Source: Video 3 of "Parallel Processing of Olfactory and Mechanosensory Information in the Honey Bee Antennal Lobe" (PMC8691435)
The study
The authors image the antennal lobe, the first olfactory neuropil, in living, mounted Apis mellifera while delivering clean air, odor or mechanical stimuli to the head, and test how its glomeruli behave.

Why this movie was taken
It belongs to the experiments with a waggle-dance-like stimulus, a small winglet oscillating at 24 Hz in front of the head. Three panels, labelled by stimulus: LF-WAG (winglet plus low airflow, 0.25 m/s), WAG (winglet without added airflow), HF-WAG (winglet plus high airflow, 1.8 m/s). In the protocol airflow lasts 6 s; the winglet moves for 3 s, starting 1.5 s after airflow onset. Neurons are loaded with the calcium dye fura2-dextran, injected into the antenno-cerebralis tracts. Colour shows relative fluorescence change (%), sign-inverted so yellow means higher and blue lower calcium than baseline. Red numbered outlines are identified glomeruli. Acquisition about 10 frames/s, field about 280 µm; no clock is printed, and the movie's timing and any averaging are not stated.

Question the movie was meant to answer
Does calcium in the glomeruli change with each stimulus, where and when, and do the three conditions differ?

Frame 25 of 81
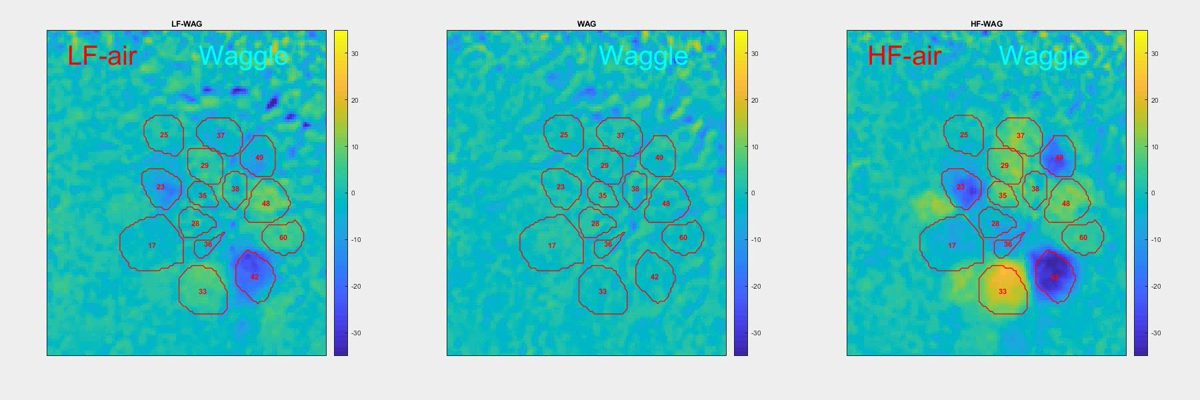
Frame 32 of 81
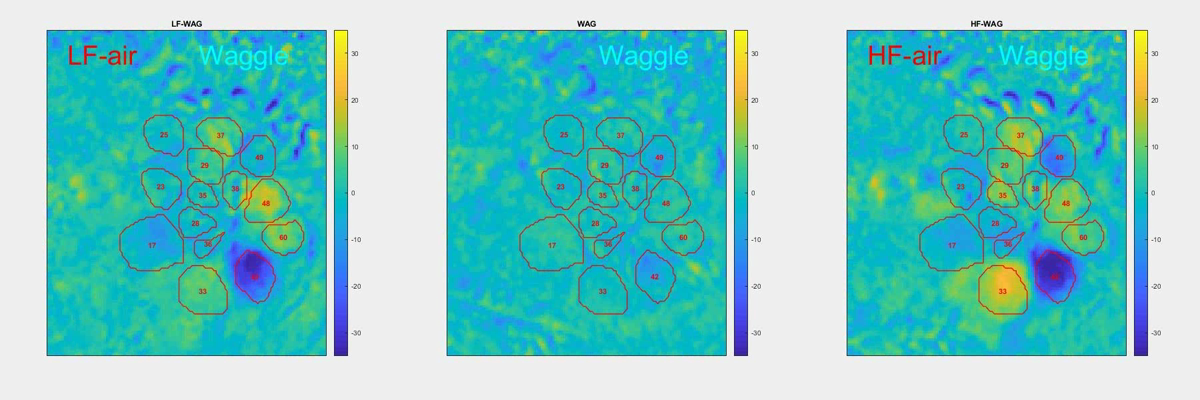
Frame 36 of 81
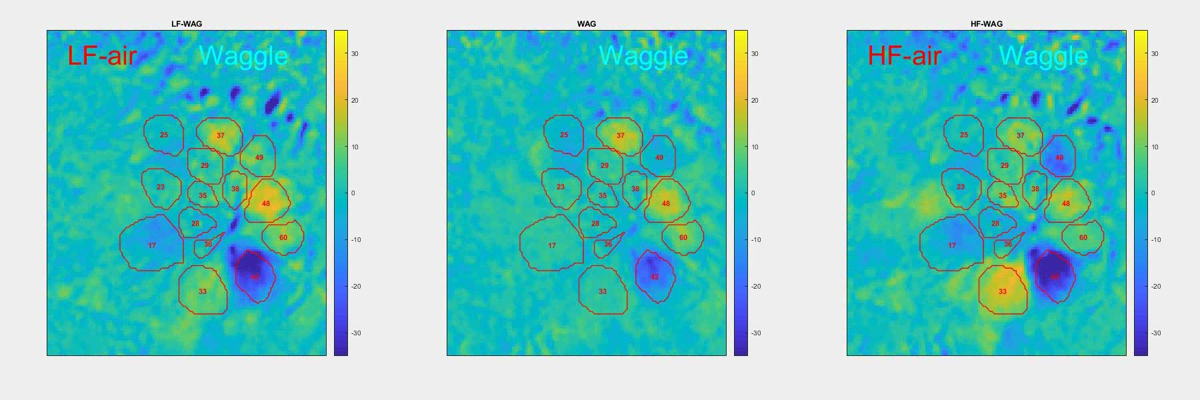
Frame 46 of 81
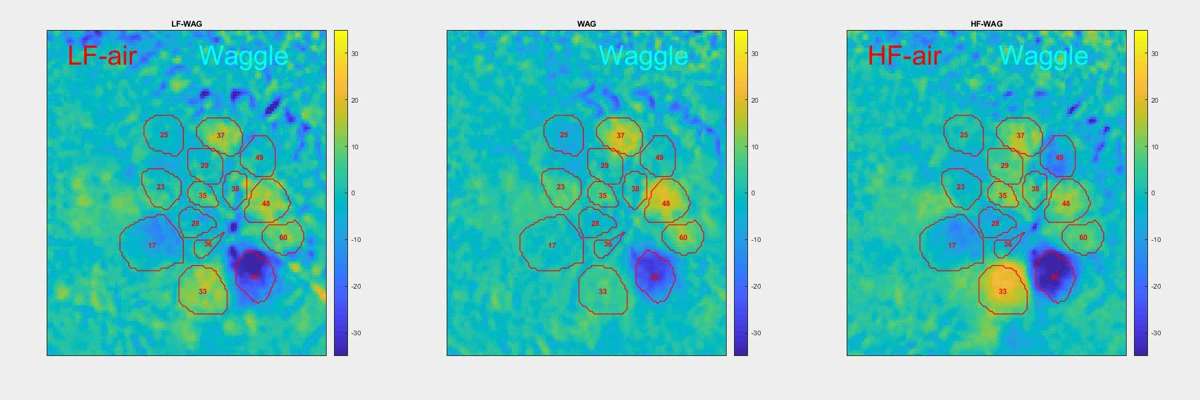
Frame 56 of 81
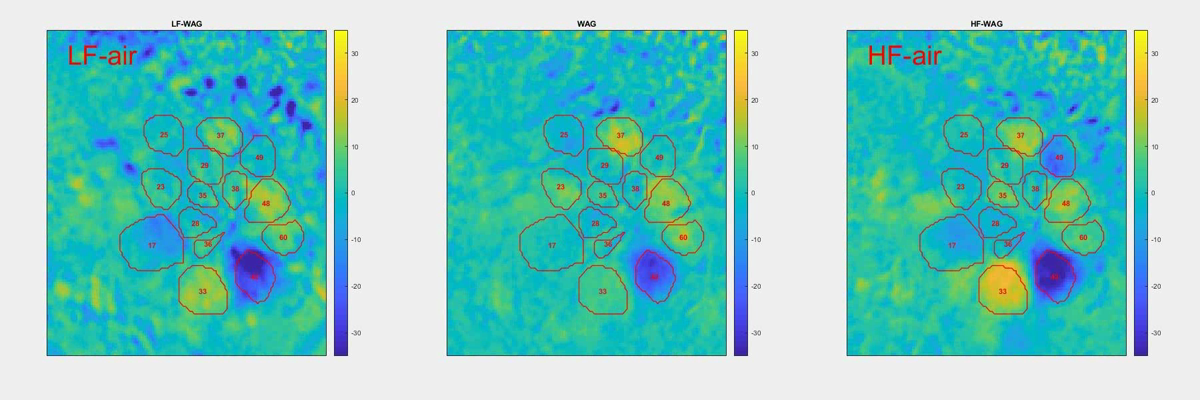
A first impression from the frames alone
The winglet cancels air responses of opposite sign in 23 and 29. Seen: air lowers calcium in 23 and raises it in 29, more strongly under HF air. During the winglet 23 returns to about baseline and 29 fades (clear in LF-WAG frames 37-65, weaker in HF-WAG frames 36-62). After the winglet 23 sinks and 29 rises again (frames 67-75) at both flows. The earlier notes credit only 23 with this reversal. Inference: the winglet does not simply add excitation. It may remove a steady-flow signal from a linked pair, through lateral inhibition between them, a shared interneuron, or disruption of the airstream at the antenna.

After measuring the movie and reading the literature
Winglet lifts inhibition in 23; 29 link unsupported
In one bee, a waggling winglet removes the air-evoked calcium drop in glomerulus 23 and slightly dents the rise in glomerulus 29, but the dent is marginal, did not repeat in another movie and is absent from the seven-bee average, so nothing shows that the two are a linked pair.

The tests that would settle the proposed 23-29 link come first: single-trial covariance, flow at the antenna and GABA block cannot be run on these files, and the tests that can be run go mostly against it.

The reader said that the winglet cancels air responses of opposite sign in glomeruli 23 and 29. Measured with the movie's own colour scale, air lowers calcium in 23, and while the winglet moves 23 goes from -10.3 to +3.0% (low flow) and -17.2 to -1.0% (high flow), then sinks again. This is far beyond non-glomerular patches (0.6 +/- 1.9, 1.1 +/- 1.7), nearly absent in air alone (+0.1, +1.7) and seen in 4 of 4 air-plus-winglet panels from what appears to be one bee (Videos 3 and 4).

In 29 the same windows read 2.2, 0.5, 4.6% and 8.3, 5.9, 10.2%. The high-flow dent is stable; the low-flow one depends on the windows chosen (-1.4 to -3.7). It appears in 2 of 4 air-plus-winglet panels. In Video 4 the contrast is +1.2 and -0.5, though noise there could hide a small dip. It also appears in 2 of 2 odor panels (-3.1, -6.8), where 23 falls too (-3.7, -6.4). Opposite movement, which a reciprocal link predicts, therefore fails with odor. The negative correlation in the winglet panels (-0.49, -0.64) is no evidence by itself: low-flow air alone gives -0.52. Timing, with 23 moving first, and one principal-component map fit a link loosely. At low flow 49 follows 23 and 37 reverses, so 23 is not alone.

For 23, the winglet alone excites the glomerulus, but simple addition predicts -5.6 and -4.7%, less than the recovery seen. Disturbed flow or release from inhibition may add to it; the cause is untested. Uniform loss of flow drive is unlikely, since 42 deepens and 33 and 17 keep their air responses.

The source paper already holds this. Fig. 3G plots the reversal of 23 bee by bee and Table S5 makes it significant at both flows. Not every bee has air inhibition in 23 to lift: about 3 of 7 show it strongly at high flow. Supplementary Figure 5 plots the dip of 29. Across seven bees 29 stays high (Fig. 3D) and is not among the significant changes. The first reader's own refutation, 29 constant through the winglet, is met by that average.

So the 23 effect is real and published; the 29 dent is small, from one bee, plotted but not discussed. Five searches found no separate report. Low score.

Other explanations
(a) Reciprocal inhibition or shared interneuron for 23 and 29, about 7%. For: r = -0.49 (LF-WAG), -0.64 (HF-WAG); 23 moves first; LF-WAG PC4 in Supp. Fig. 2 shows 23, 37 and 49 dark with 29 lighter (by eye). Against: r is as negative in LF air alone (-0.52) and WAG (-0.53), where there is no V-shaped dip in 29; +0.42 in HF air; same direction with odor; no dip in Video 4 or the bee mean. The decisive tests (single-trial covariance, GABA block) cannot be run.
(b) Winglet breaks up the steady stream, removing flow drive throughout, about 15% as sole cause. For: 23, 49 and 37 lose LF air inhibition together. Against: 42 deepens (-6.5 vs -2.3 in air), 33, 17 and HF 49 keep their air responses; 37, 48 and 60 are excited by the winglet alone. Flow with the winglet moving in the stream was not reported (only winglet alone, 0-0.03 m/s).
(c) Simple addition: wrong in size for 23 and in sign for 29 (sums 7.1, 15.1 vs 0.5, 5.9), partly because 29 was already lower before the winglet.
(d) Noise, motion or run-to-run variation: excluded for 23; a real possibility for 29 at LF.

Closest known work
PMC8691435 (source, opened): same data; the 23 reversal is reported and the 29 dip plotted. Left as new: only the remark that the 29 dip exists in one bee and does not track 23.
PMC9667105 (passages opened): review/model of mechano- and chemosensory integration, with inhibitory air responses and wind as a weak global input; no 23/29 pair or winglet reversal in the passages returned.
PMC10299490 (passages opened): Granger links between bee glomeruli, patchy inhibition; no airflow in the passages returned.
PMC13596557 (passages opened): model of diverse wind responses; no steady-versus-oscillating cancellation in the passages returned.
PMC8529024 (abstract only): moth model of mechanosensory input to pulsatile odor tracking.

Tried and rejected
Could not be run: single-trial 23/29 covariance (movies look trial-averaged), flow at the antenna, GABA block, bee-by-bee time courses of 29 (not published). Bleed from 37 into 29: rejected, four sub-regions dip. Window choice: LF dip of 29 varies from -1.4 to -3.7, HF stable. Patch nulls made for all movies. Fast anticorrelation: high-pass r -0.34/-0.23 (LF-/HF-WAG), -0.16/-0.14 (air), -0.34 (24 Hz, no dip in 29), +0.08 (4 Hz), so not specific. Five searches found no separate report.

